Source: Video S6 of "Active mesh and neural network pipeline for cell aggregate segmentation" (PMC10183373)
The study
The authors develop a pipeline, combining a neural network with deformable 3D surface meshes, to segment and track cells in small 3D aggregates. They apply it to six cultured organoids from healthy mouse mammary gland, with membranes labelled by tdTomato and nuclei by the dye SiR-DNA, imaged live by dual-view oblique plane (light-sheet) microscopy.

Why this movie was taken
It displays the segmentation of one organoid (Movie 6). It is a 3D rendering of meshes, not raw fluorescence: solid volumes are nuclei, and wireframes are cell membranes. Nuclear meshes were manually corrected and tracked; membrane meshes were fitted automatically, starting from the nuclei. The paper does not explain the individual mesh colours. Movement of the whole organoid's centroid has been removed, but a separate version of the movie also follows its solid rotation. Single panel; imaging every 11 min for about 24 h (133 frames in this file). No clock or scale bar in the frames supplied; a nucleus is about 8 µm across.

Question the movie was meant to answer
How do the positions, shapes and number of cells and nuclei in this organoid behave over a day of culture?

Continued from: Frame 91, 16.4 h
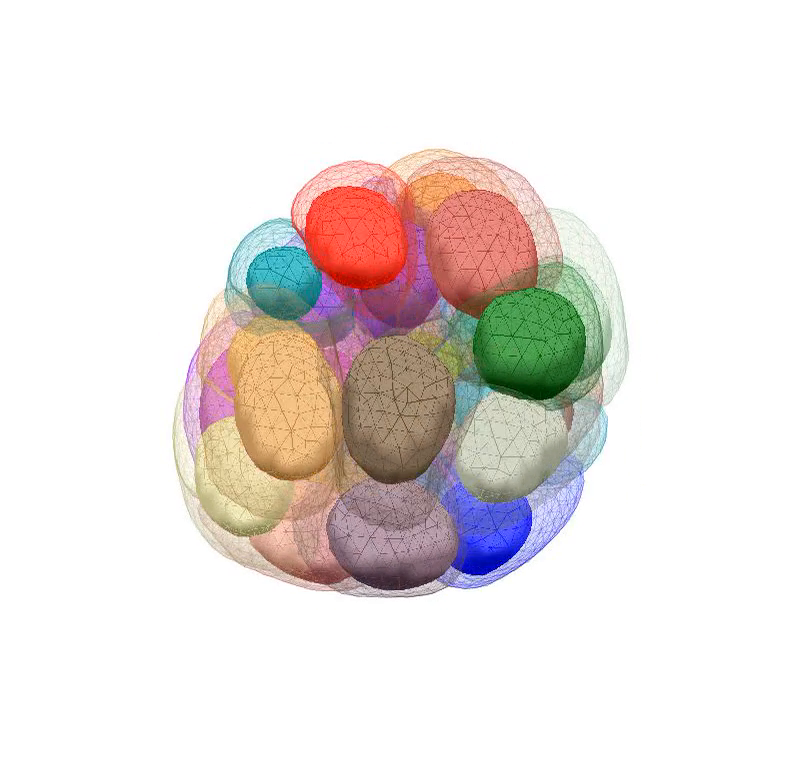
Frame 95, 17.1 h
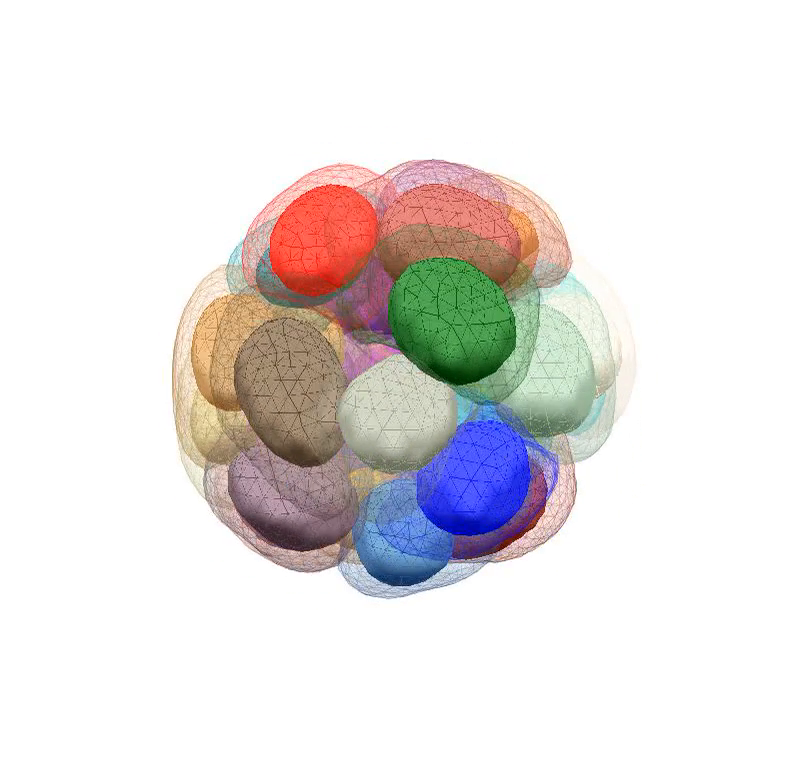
The organoid keeps turning leftward, now as one ordered stream: the brown, pale grey and mauve nuclei cross the near face together by about 8 µm in 0.7 h (roughly 11 µm/h), while the red and salmon ones near the upper pole shift only 2–3 µm. That gradient is what rotation predicts, so much of the speed difference I noted earlier need not be slippage.

The fit is not complete. The green-nucleus cell lags the stream as the pale grey cell slides past beneath it. The green nucleus flattens and dents slightly on that side at 16.7–16.9 h, then regains a convex oval by 17.1 h, as expected of a pliable nucleus briefly pressed by a passing neighbour, though mesh fitting could contribute.

The bright blue nucleus climbs rather than following the mauve one, and their separation widens from about 7 to 13 µm as another cell emerges from the underside between them. Tilted rotation may explain part of this. The small teal nucleus passes behind the red one without a visible sister, leaving division unsupported.

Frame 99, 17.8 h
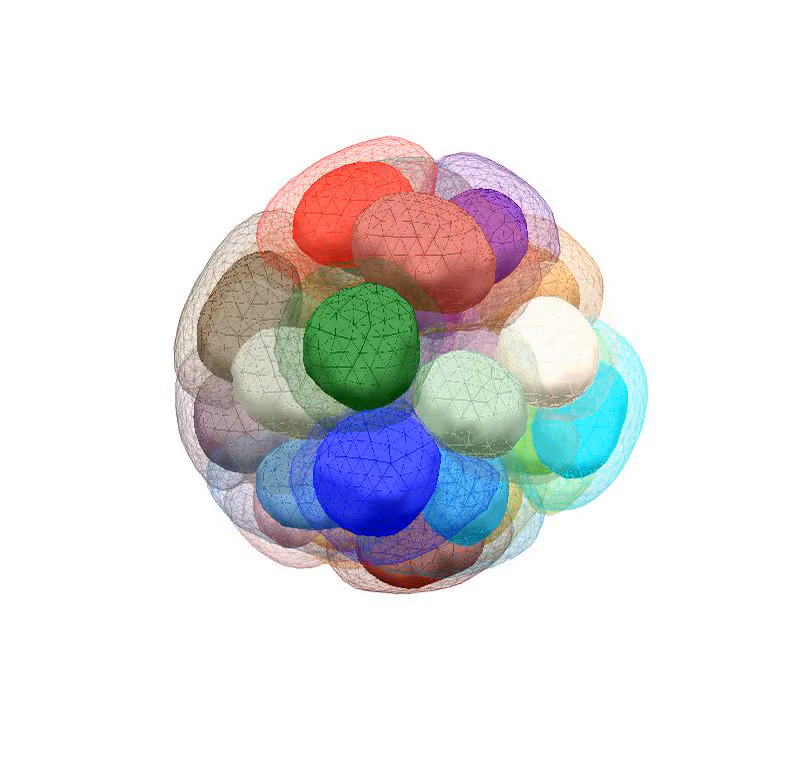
The organoid is still rotating as a coupled body, but its axis has tilted to add a clockwise swing. Cells crossing the near face move leftward at about 9–12 µm/h, climbing on the left and descending on the right. The two cells near the upper pole go opposite ways, one right and up, the other left and down, mostly after 17.3 h, as expected on either side of a tilted axis. The lower cell that had been climbing now joins the leftward stream, so its earlier divergence was probably tilt rather than slippage.

Some rearrangement remains likely. The cell whose nucleus was dented closes steadily on that lower cell, from about 11 to 9 µm between nuclei, until their boundaries overlap. Meanwhile the neighbours on either side of them separate from about 11 to 13 µm. This resembles a junctional neighbour exchange, but the changes are small and depth could contribute. Newly exposed nuclei fit rotation, and no division is evident.

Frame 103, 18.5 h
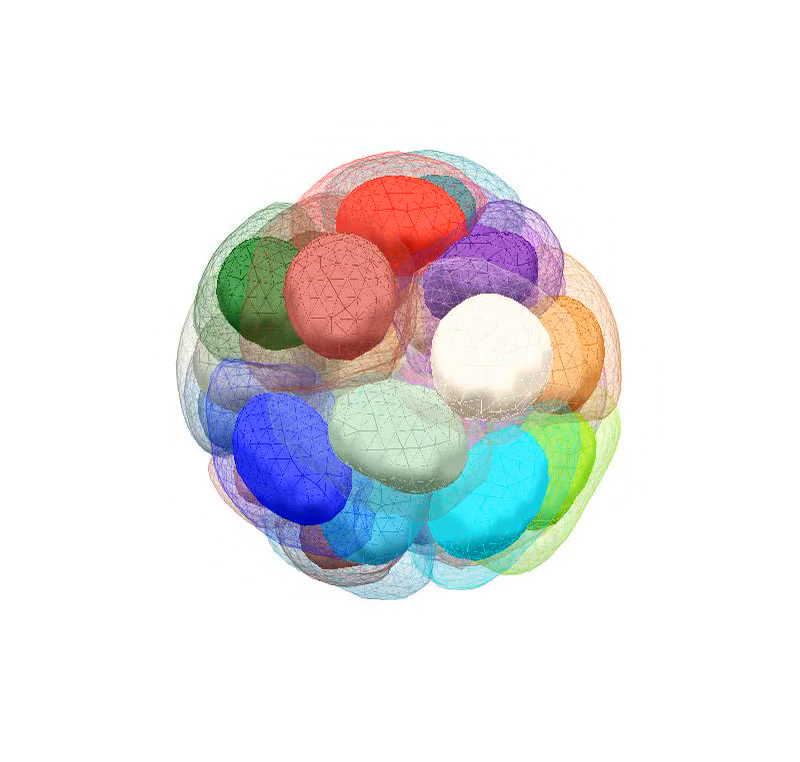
The organoid keeps rotating coherently, and the clockwise swing is now easier to see because its pole faces us more directly, near the contact between the red- and salmon-nucleus cells. Red shifts about 3 µm right above this pole and salmon about 6 µm left below it, while green climbs on the left and orange and cyan descend on the right.

The neighbour exchange I proposed at 17.8 h now looks doubtful: green and blue nuclei separate again, from about 9 to 12 µm, so that approach was transient or a depth effect. Their separation, mostly after 18.0 h, exposes deeper cells, with no lumen evident. Salmon closes on green as green nears the edge, and white and cyan spread as they turn toward us, both probably foreshortening.

The pale green and blue nuclei lengthen, either squeezed side by side or seen from a new angle. A teal nucleus emerges behind red at 18.5 h, probably the one hidden earlier, which argues against its loss. No division is evident.

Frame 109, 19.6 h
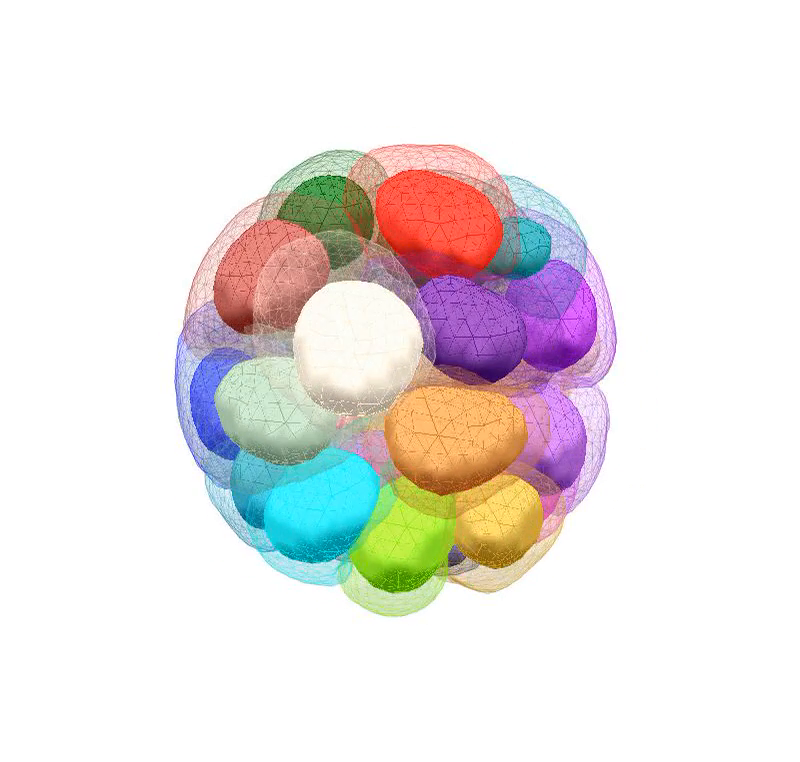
The organoid keeps turning clockwise around a pole on its upper near face, while neighbours near that pole change places. Lower cells sweep leftward at about 8–11 µm/h (cyan travels about 12 µm in 1.1 h), green climbs, red moves only about 3 µm right, and violet descends.

The white-nucleus cell moves about 9 µm left beneath this pole, fastest between 18.9 and 19.1 h. During the same step red and salmon begin to separate rapidly, their nuclei moving from about 7 to 12 µm apart overall, and the white cell's boundary extends up toward green. Salmon is nearing the edge, where turning should compress spacing, so this separation is probably real slippage: the red–salmon contact seems to yield as white wedges in. Green and white also converge, though foreshortening contributes.

The orange nucleus broadens mainly as it turns toward us. Teal reappears as one small nucleus without a clear sister, and no division or death is evident.

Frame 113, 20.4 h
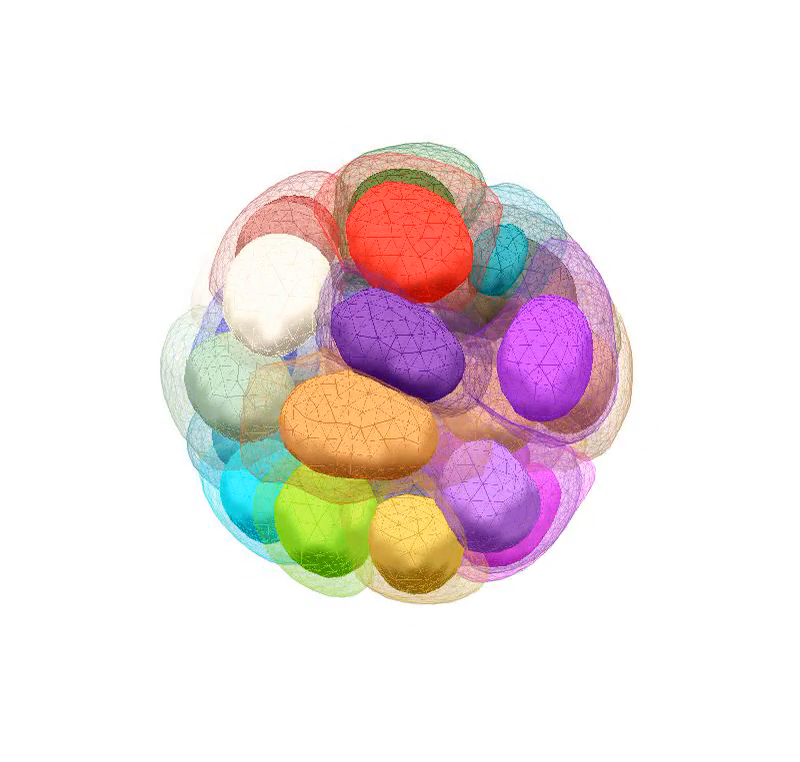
The organoid keeps turning clockwise, but its pole seems to have moved up to between the red- and green-nucleus cells. Red reverses its earlier rightward drift and moves about 3 µm left and down, while green travels about 5 µm right and passes behind it. Below the pole, orange, yellow and white cross about 6–7 µm in 0.7 h, at much the same pace as before.

Within this stream the orange and violet cells pack together. Their nuclei converge from about 8 to 6 µm, mostly between 19.8 and 20.0 h, and both end as long ovals lying side by side. Turning toward us should widen their spacing, so real compression is likely, although the new view could account for some lengthening. Violet and magenta separate, largely because magenta turns into view.

Red and salmon close from about 12 to 9 µm as white slips in front of salmon, so the contact loss I proposed was perhaps temporary or exaggerated by depth. No division or death is evident.

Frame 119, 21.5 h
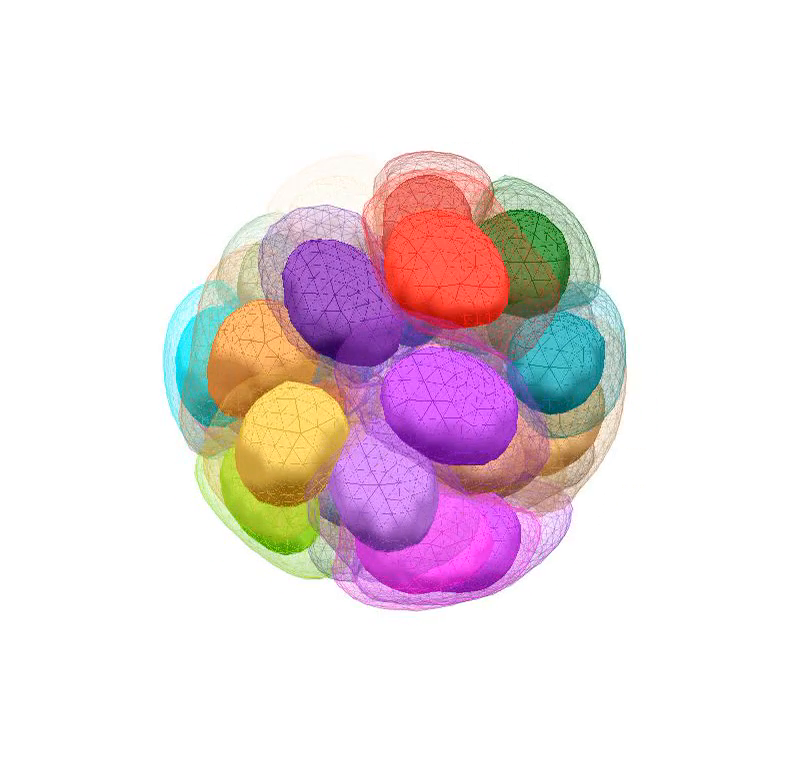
The organoid keeps turning clockwise, with its pole now facing us almost directly, just below the red nucleus. Around it yellow climbs about 12 µm on the left in 1.1 h, salmon and green cross the top rightward, teal descends on the right, and lavender moves left below. Red and violet, near the pole, shift only 3–5 µm, as rotation predicts.

Near the pole, cells also seem to exchange neighbours. Red and magenta nuclei converge from about 13 to 10 µm, and from 20.9 h the magenta cell's boundary reaches beneath red, while violet and teal spread from about 10 to 17 µm. Turning toward us should widen the first pair, so contacts are probably remodelling, although teal's emergence from depth exaggerates the second change.

The teal nucleus enlarges from about 5 to 7 µm as it emerges, suggesting its smallness was partly an end-on or hidden view; with no visible sister, division remains unsupported. Orange shortens near the edge through foreshortening, released compression, or both.

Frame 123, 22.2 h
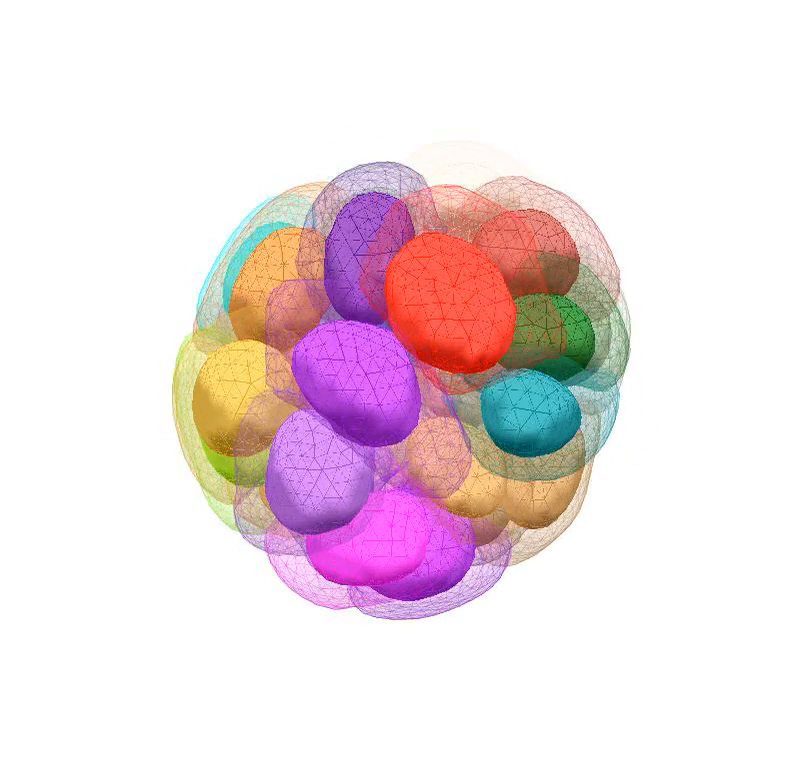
The organoid keeps turning clockwise, but the cells around the pole turn further than their neighbours, so the cluster is probably shearing within its surface layer. The red–violet–magenta trio swings about 45–50° in 0.7 h, while orange, teal and the lower cells swing only about 20–30° around the cluster. All three of the trio's spacings shrink by 1–2 µm.

The magenta cell does most of the shifting, moving steadily left by about 7 µm, away from teal (about 9 to 13 µm) and past lavender. The magenta–lavender pair even swings slightly counterclockwise, hard to explain by one turn facing us, although a tilted axis or unequal depth could contribute. E-cadherin contacts are probably remodelling on both sides. The opening gap exposes deeper nuclei, with no lumen evident there.

The violet nucleus narrows beside red, consistent with squeezing or a new view. The adjacent tan nuclei emerge from behind others, so their closeness does not show division.

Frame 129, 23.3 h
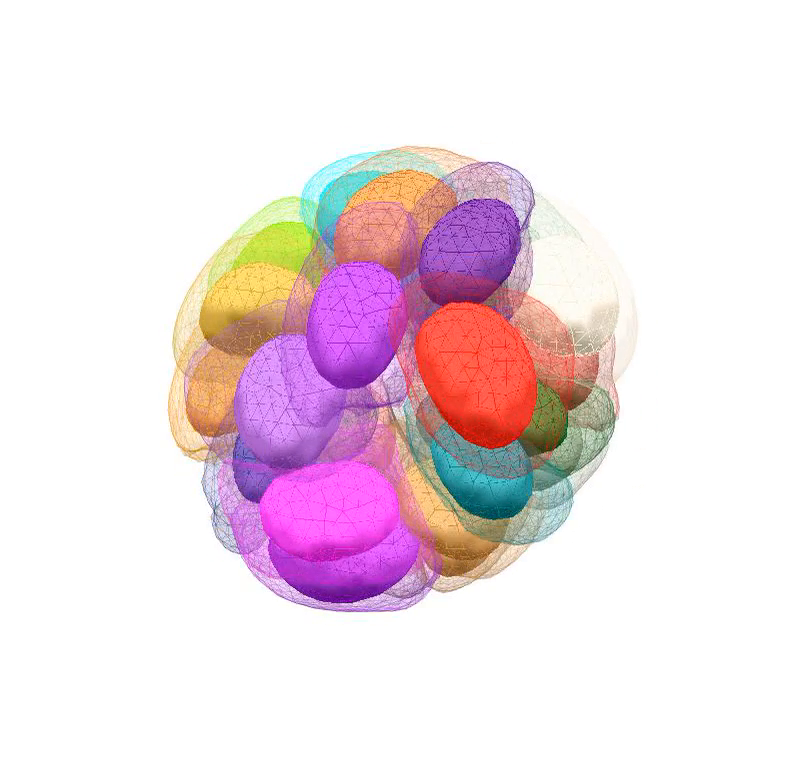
The organoid keeps turning clockwise, now around a pole lying between two cells of the central trio: the one that drove the earlier leftward shift climbs about 4 µm, mostly after 22.7 h, while its largest-nucleus neighbour descends about 5 µm. The trio again swings further (about 50–60° in 1.1 h) than surrounding cells (about 20–50°), consistent with surface shear, though upper cells outpace lower ones and axis tilt may contribute.

The trio's earlier tightening was temporary: its upper nucleus separates from the largest one, from about 6.5 to 8.5 µm after 22.5 h. The largest steadily closes on the cell I suspected of intercalating outward, from about 9.5 to 7 µm, and partly covers its nucleus, probably by sliding over it as contacts remodel. The climbing cell's nucleus narrows by about a third until 22.9 h, then partly rewidens as it clears its neighbours, suggesting brief squeezing, although turning could look similar.

A cleft opens beneath the pole, exposing deeper cells but no evident lumen. Newly visible edge nuclei fit rotation, not division.

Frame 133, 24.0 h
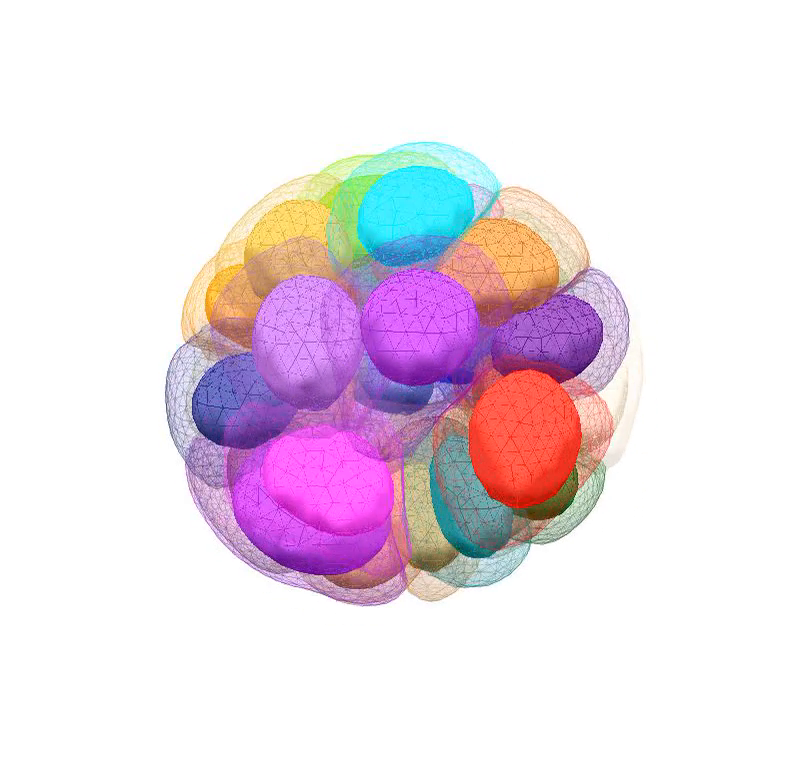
The organoid ends the day still turning clockwise, with its pole now lower on the near face, between the magenta- and teal-nucleus cells, which shift only about 2 µm each, in opposite directions. The orange and dark purple cells farther above it travel about 8 µm in 0.7 h. The central trio now swings only about 15–40°, no more than its neighbours, so some of the surface shear I inferred earlier was probably axis tilt.

Some local sliding remains likely. The red cell closes further on teal, from about 7 to 6 µm, and covers more of its nucleus, which ends long and narrow, as expected if it is compressed or overridden. The violet nucleus rounds up by 23.8 h as its spacing from red and lavender widens, supporting relief from brief squeezing. A deeper blue nucleus is exposed in the cleft from 23.6 h, so cells, not an evident lumen, lie beneath.

Roughly as many nuclei are visible as at the start, and the outline is only about 6% wider, so beyond the one probable division at about 6 h this view shows rearrangement without clear net growth or loss.

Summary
This mammary organoid behaves as a small, cohesive cell cluster that rotates while its cells change neighbours. The same cells return to the near face about 10 h later, so it completes more than one full turn. A rigid-rotation fit gives roughly 25–30° per hour over the first 6 h, 15–20° at 6–12 h and 35–40° after 15 h. The axis keeps much the same tilt until about 15 h, apart from brief wobbles, then becomes more upright and turns toward us after about 20 h, so leftward travel gives way to a clockwise swing.

Some neighbours approached or separated in ways a single rigid turn does not easily explain, especially at 6.9, 11.8 and 14.0 h. Several nuclei narrowed or dented as neighbours passed and later recovered. One cell probably divided at about 6 h.

In human mammary organoids, alveoli also rotate persistently, and in branches blocking E-cadherin stops collective migration [PMC10903482]. Traction on the matrix and actomyosin remodelling of E-cadherin contacts probably act here too, but neither forces nor junctional proteins are shown.

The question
The movie answers this partly. Positions are clearest: cells circulate continuously, and the frames at 0.0, 6.9, 15.3, 19.6 and 24.0 h show different cells facing us. Neighbour exchange is well supported: in the version of the movie that follows the solid rotation, individual cells still pass between neighbours that hold their places.

Cells stay rounded at the free surface. The outline goes from 1.24 times as long as wide at 0.0 h to nearly circular at 24.0 h, partly perhaps through viewpoint. Nuclei remain mostly ovals with temporary distortions, notably the waisted one at 15.3 h.

Number is least certain. At 5.8–6.0 h a large round nucleus is replaced by one of less than half its projected area that then grows, which probably marks a division, though the sister is not certain. No death or extrusion is confirmed, similar counts are visible at both ends, and one view hides cells. Complete 3D tracks would be needed.

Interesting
First, the rotation more than doubles in angular speed between about 9 and 17 h, and its axis swings widely only late. The fit allows for axis tilt, so I am fairly confident of both, though absolute rates depend on nuclear depth. In human alveoli the rotation was nearly constant and did not change direction [PMC10903482], so this small cluster may have a less stable traction polarity. Blocking integrin or myosin would test this.

Second, the cluster is not a rigid ball. With the solid rotation removed, one cell crosses from one side of the visible face to the other between about 7.6 and 10 h, passing between neighbours, and others follow. I am fairly confident of this exchange; the faster swing near the pole at 22.2–23.3 h is less certain, because axis tilt explains part of it. Following contacts with fluorescent E-cadherin would show how they yield.

Third, one nucleus became long and waisted at about 15 h, then appeared small, and later enlarged as it emerged again. It may have been squeezed between converging cells, or one mesh may have spanned two nuclei; outward intercalation is speculative. Its 3D volume and depth, checked against raw SiR-DNA images, would distinguish deformation from division, viewpoint or mesh error.

